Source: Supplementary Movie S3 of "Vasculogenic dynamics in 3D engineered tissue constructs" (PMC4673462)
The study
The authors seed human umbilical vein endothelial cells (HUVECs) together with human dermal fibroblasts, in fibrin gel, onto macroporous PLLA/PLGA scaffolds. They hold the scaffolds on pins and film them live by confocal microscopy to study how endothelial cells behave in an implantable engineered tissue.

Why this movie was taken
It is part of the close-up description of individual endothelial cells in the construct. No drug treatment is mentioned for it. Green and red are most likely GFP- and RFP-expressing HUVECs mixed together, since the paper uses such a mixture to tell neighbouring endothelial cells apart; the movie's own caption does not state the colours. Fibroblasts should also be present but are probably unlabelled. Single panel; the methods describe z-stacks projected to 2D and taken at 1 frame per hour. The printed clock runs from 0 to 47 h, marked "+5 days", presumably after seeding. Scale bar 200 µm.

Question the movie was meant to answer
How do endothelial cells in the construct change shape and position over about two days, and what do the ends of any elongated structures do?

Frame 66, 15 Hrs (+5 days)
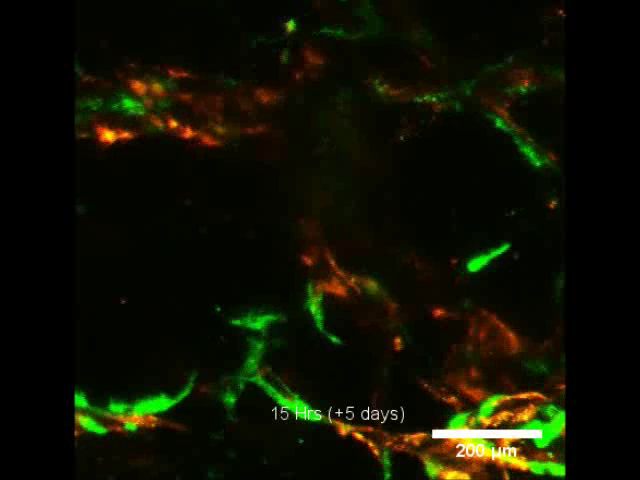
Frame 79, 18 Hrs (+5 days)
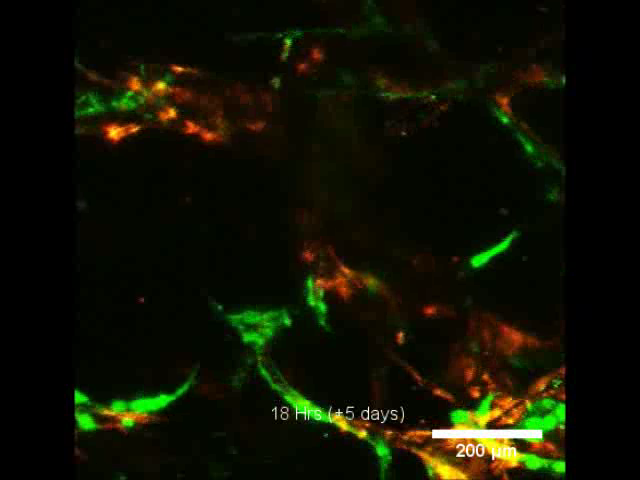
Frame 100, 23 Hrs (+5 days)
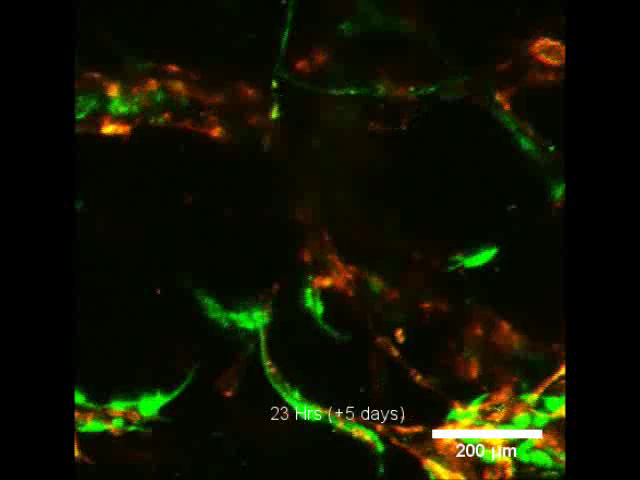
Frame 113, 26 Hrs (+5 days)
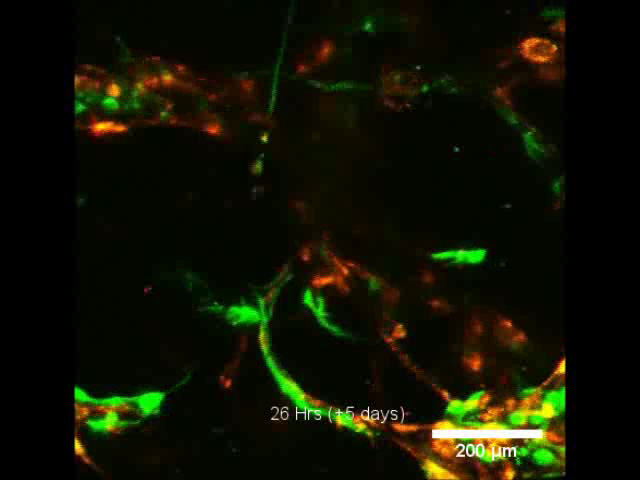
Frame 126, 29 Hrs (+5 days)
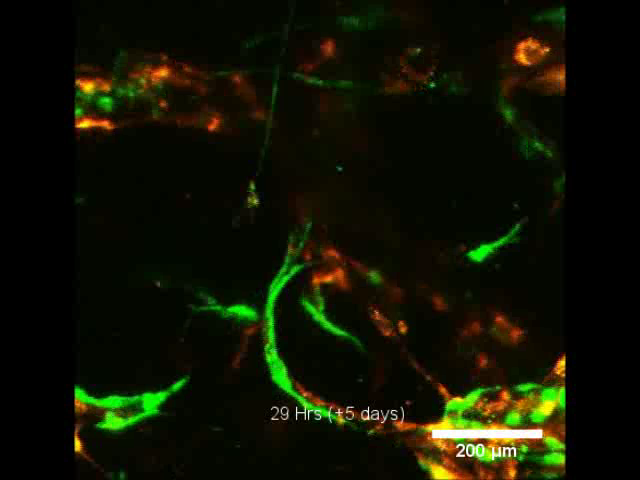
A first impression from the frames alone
GFP rails around an RFP core: the RFP cell may travel in a sleeve made by GFP cells. Seen: the cord shows paired GFP edges with a dimmer middle from about 15 h. RFP specks lie within its width at 23-26 h, and from 29 to 36 h RFP fills the space between parallel GFP prongs at the front. A bright RFP stretch later moves along the same line. The notes treat this as cells side by side or in file. Inference: a coaxial arrangement, with a GFP cell partly wrapping an RFP cell, would give paired edges, RFP between the tips and easy sliding. It would also be a possible route to a lumen by one cell ensheathing another. Two adjacent strands in projection, or RFP vesicles taken up by the GFP cell, could look the same.

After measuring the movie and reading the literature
Red and green vessel cells run side by side
In one filmed sprout of an engineered vessel, red and green endothelial cell material shares a thin cord, and where the red is bright it lies mostly along one side of the green, not visibly inside a green sleeve.

The test that would settle this, a cross-section of the z-stacks, cannot be run: the movies are projections with colour at half resolution (Methods). All counts are from one sprout in one movie, with one further cord in Movie S4.

The paired green edges are real but intermittent. Perpendicular profiles give two green peaks about 22 µm apart at 40-57% of usable positions at 12, 15 and 17 h, 17% at 16 h and almost none at 14 and 19 h. They return at 11-33% of positions at 27-36 h. A green-only cell gives 0 of 151 positions and a red-only sprout in Movie S6 gives 11 of 1,107. What makes the edges is untested; at 30-36 h the front ones splay like separate processes.

The red core is found only in places. It counts as flanked at 7 of 7 rear positions at 16 h and 19 of 50 front positions at 27-28 h, and a compact red spot travels with the forked front from 27 to 35 h. Overall, red between the rails exceeds red outside both at about 24% of some 646 positions, and is clearly brighter than on the rails at about 2%.

Where red is bright, in the rear cord at 29-35 h, it lies beside the green peak at 303 of 315 positions, or 439 of 485 at a lower threshold. It is flanked at 5 and 8. Over the whole cord 72-93% of bright red positions are on the concave side. This meets the first reader's refuting condition for that stretch and time, not for the whole movie. At 36-38 h red overlaps green at 90 of 159 positions, which fits stacking in depth, sliding or a partial wrap.

Movie S4 shows orange on one side of green at all seven times, 0 of 228 positions on both sides. The reverse arrangement was tested only on an off-centre trace, and a faint second green rim is visible at 33 h.

Figure 2A shows this sprout with red along or over green; the text discusses only tip cells, filopodia and alternation. The other figures and supplementary images were not opened. Endothelial cells passing each other in a sprout are already reported (PMC6594931), as is pairing along the sprout (PMC8380458).

The commitment is to adjacent cells in one sprout, about 65%, with sliding inferred. A closed sleeve is about 10%. A short-lived partial embrace at the front is not excluded.

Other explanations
1. GFP sleeve around an RFP cell, about 10%. For: flanked red at 16 h and 27-28 h. Against: 5 of 315 flanked in the rear cord at 29-35 h.
2. RFP or autofluorescent vesicles in the leading GFP cell, about 12%. For: compact red spot moving with the front; a yellow clump at the end of another green filament. Against: does not explain the long red strand behind.
3. A thin RFP process leading between GFP prongs, compatible with the best explanation. For: the same spot. Against: red leads green by only 0-5 px at 27-33 h and 3-6 px at 34-36 h, near the resolution limit, and the larger lead at 37-38 h may be background red objects; tip R/G of 0.28-1.27 overlaps green-only fibres at 0.18-0.77.
4. Two cells on opposite walls of a cord or lumen, about 8%. S4 at 41 h looks compatible. Untested.
5. Display artefact alone, about 5%. A green-only control beside the red cluster gave 28 of 48 weak 'beside' calls at the low threshold. It cannot make the bright rear strand.

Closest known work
Nearest: PMC6594931 (opened, passages). Endothelial cells in linear aortic-explant branches overtake and pass each other, with attraction between passing neighbours. Same: neighbours changing order in a sprout. Differs: nuclei tracked, mouse aorta, no two-colour outline. Left as new: only the two-colour geometry of a single sprout, which is descriptive.
PMC4673462 (source, opened): same sprout, tip-stalk exchange; arrangement across the cord not discussed.
PMC8380458 (opened, passages): zebrafish cell pairing through junction rearrangement makes multicellular sprouts. Differs: in vivo, junction labels.
PMC12564000 (opened around 'wrapping'): review listing cell wrapping; passages returned show no endothelial cell wrapped around another.
PMC6119192, PMC4610218: search text only.
Two searches for one endothelial cell ensheathing another gave no match; weak evidence of absence.

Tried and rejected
A red threshold of 35 was rejected because green-only controls crossed it; 50 and 65 were used instead. The front half is left out of the main count because a neighbouring red cluster contaminates it; there 'between' was 22 of 136 at R>=65 and 47 of 354 at R>=50. Tip R/G was not decisive. The first S4 trace ran off the cord; the redo tests red around green, not green around red, and its 11-16.5 px offsets partly reflect large orange cells nearby. The idea that any labelled sprout shows double edges was not supported by S6 (11 of 1,107). The source text was read at the start, so the pixel work was not fully blind.

